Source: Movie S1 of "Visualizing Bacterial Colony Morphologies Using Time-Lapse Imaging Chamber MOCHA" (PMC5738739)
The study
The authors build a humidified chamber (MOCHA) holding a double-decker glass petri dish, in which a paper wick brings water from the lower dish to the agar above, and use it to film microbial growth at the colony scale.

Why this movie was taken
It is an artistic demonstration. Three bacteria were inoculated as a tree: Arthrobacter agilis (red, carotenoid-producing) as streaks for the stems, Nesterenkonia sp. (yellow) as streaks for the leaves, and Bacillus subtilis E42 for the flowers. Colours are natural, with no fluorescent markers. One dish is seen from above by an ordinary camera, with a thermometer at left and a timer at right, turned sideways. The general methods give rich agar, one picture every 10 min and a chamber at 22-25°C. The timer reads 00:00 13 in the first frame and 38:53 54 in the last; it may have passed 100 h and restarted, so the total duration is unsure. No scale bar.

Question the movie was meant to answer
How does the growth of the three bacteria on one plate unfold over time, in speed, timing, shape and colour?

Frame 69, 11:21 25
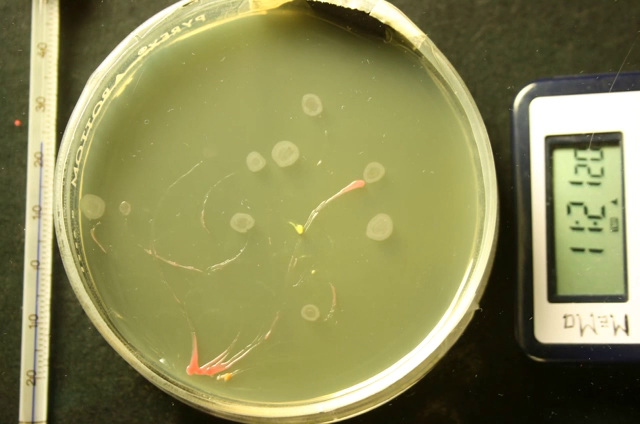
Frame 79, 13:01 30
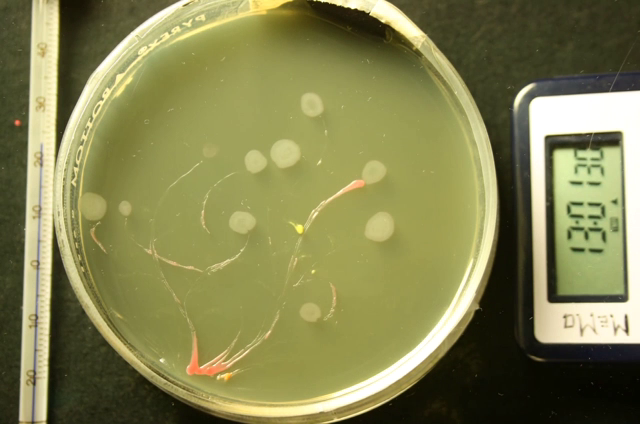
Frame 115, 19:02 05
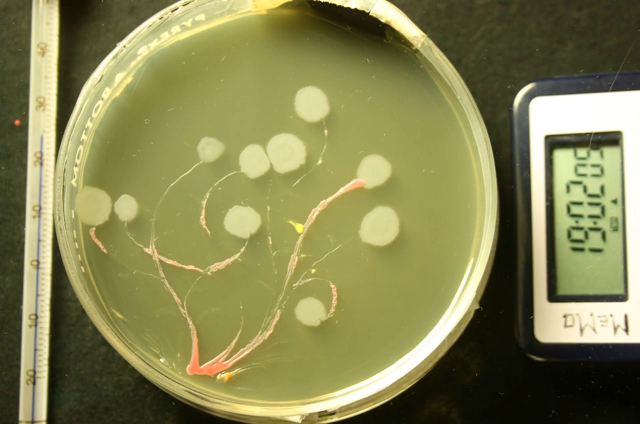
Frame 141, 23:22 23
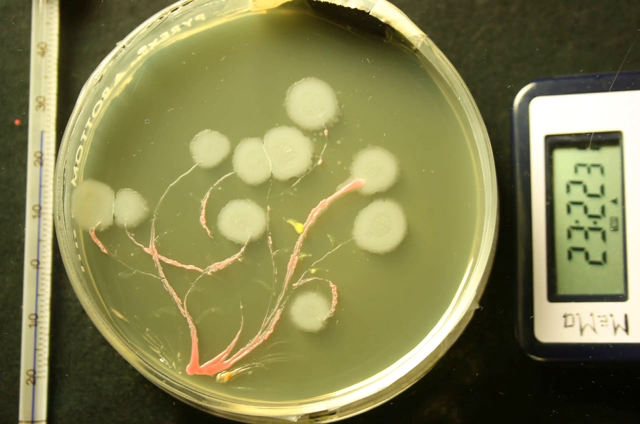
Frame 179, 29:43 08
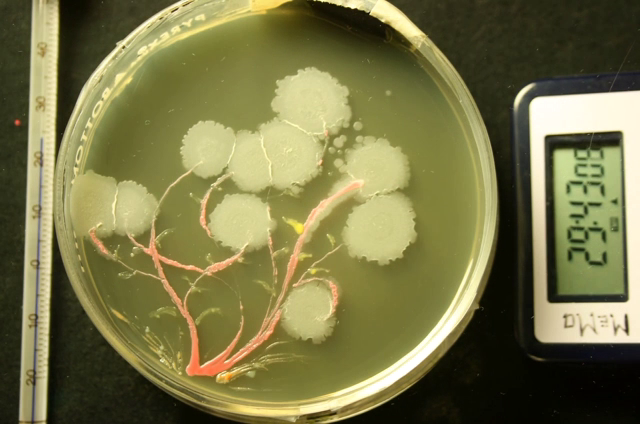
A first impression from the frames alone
Flower rims turn scalloped at nearly the same time whatever the flower's size or age. Seen: rims are smooth at 19 h. By about 23 h large, small, early and late flowers all have finely scalloped, thinner edges, including the upper-left flower that was barely visible at 13 h. Established: branching or lobed fronts can follow from nutrient limits, surfactant spreading or motility. Inference: if local size or age set the change, the late flower should lag. Near-synchrony instead suggests a plate-wide cue, such as the warming toward 25°C, surface moisture, a diffusing signal or surfactant, or time since inoculation.

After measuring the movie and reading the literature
Petal edges roughen together, during a warm spell
On one dish, nine painted spots of the soil bacterium Bacillus subtilis went from smooth to scalloped edges within about five hours of each other, during a warm spell in which all nine spread faster, but the faintest spot's outline changed last, and one colony that appeared about half a day later stayed smooth long after them; the cause was not tested.

What would settle the cause, constant temperature and staggered spots of a known strain, does not exist in this material, and no other opened movie can test synchrony. What follows concerns nine flowers on one dish.

Their rims are smooth at 19 h and scalloped by 26-30 h. Rim texture rises between frames 133 and 161 in nine of nine; outlines lobe between 143 and 169, with eight of nine safely measured. The reader's near-synchrony, within about five hours, holds. At 23 h many rims are beaded but several outlines are not yet lobed.

The claim that the late upper-left flower does not lag is half true. It emerged 3-4 h after the rest. Its rim beads first, also on arcs facing the light in the same way, yet its outline lobes last. Outline onset follows emergence at three of five thresholds (rho 0.72-0.77), but not at the two lowest, not for texture, and not significantly without this flower.

Synchrony is weak evidence for a plate-wide cue, since all flowers were painted before filming and eight of nine emerged within 2 h. Two accidental comparisons bear on it. One colony appearing about half a day later was smooth when the flowers were lobed, and roughened weakly from frame 297 in air of about 22.5-23 degrees. Satellites look smooth beside scalloped rims. If they are the same strain, which is unproven, a cue acting on every colony alike is unlikely and a warm spell is not strictly required. The late colony, though, also contradicts a simple rule of age or size: it took about twice as long since emergence as the flowers, at about half their radius. A lone S5 colony of the same strain scallops without neighbours.

The thermometer adds a real coincidence. The air warms from 23.0 to 25.2 degrees from frame 97, and front speed rises 1.4- to 2.2-fold in nine of nine flowers, peaking at frames 135-147 in eight, then falls with the air. One event cannot separate warmth from a growth-phase burst, and the slow late colony in cooler air fits an accelerating role for warmth.

Best guess, about even odds: a front change set by local development, perhaps hastened by warmth. Mechanism is unseen. Edge break-up above a critical radius (PMC6533293) and timed edge changes (PMC4403855) are known in B. subtilis; only this side-by-side timing is new. The source paper, including Fig. 2a, does not report it. Interest is low to moderate.

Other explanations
1. Warming as trigger or strong accelerator, about 28%. For: temperature rose about 2 degrees at frames 97-121; front speed rose in 9 of 9 flowers and fell again as the air cooled; beads appear on the warm plateau; the late colony, in cooler air, took about twice as long to roughen and did so weakly. Against: one usable event on one plate (the first warm spell preceded visible growth; the third was not analysed); 'low' peaked late; a 1.4-2.2-fold change exceeds ordinary growth for 2 degrees (inference); the late colony did roughen without a warm spell.
2. A diffusing signal or surfactant, about 12%. For: fronts sped up together. Against: satellites in the same field look smooth; a lone S5 colony scallops. No spatial gradient of onset was tested.
3. Wetting or drying of the agar, about 7%. Untested; surface moisture cannot be read from the film.
4. Imaging artefact, about 3%. Side light and blur bias bead detection, but outline lobes persist.

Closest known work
Nearest: PMC6533293 (passages opened): chaining B. subtilis biofilms; circular edge structures become unstable above a friction-dependent critical radius and split. Same: a smooth curved front breaks up. Differs: microscopic edge structures, no comparison of unequal colonies on one dish.
PMC4403855 (passages opened): sliding B. subtilis passes from dendrites to petals at about 11-13 h, with surfactin then matrix expression. Same: a timed change in edge form. Differs: 0.6% agarose, 37 degrees, no staggered colonies in the passages read.
PMC4616241 (passages opened): surfactin lowers surface tension and fronts burst out as tendrils or a thin film. Differs: swarming on soft agar.
PMC9486643 (passages opened): edge expansion by chain growth and matrix; no scalloping onset in what I read.
PMC5674941, PMC7023499 (passages opened): colony kinetics and form; no synchrony test in the passages seen.
Left as new: only the timing of nine unequal flowers on one dish beside a thermometer. Six of ten searches were used, so absence in print is weakly supported.

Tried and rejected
- First contour roughness mixed colony shape with lobes, as some centres were off; replaced by detrended, band-passed measures.
- Piecewise-linear onsets disagreed between texture (cR 114 to R1 144) and edge (top 128 to UL 160); not used.
- Edge thresholds of 0.25-0.3 px lie at or below the baselines of UL, cR or low, so their onsets are unsafe; for 'low' this holds to 0.4 px.
- Onset did not track radius significantly (rho about -0.6).
- A crop labelled 'late' in a check missed that colony; corrected in a check.
- One script crashed, rerun on five flowers; cR, R1, low and R2 have no same-facing test.
- My first draft called the late colony a day younger; by its emergence it is about half a day.
- Third warm spell (about frames 685-760) not tested for a front response.

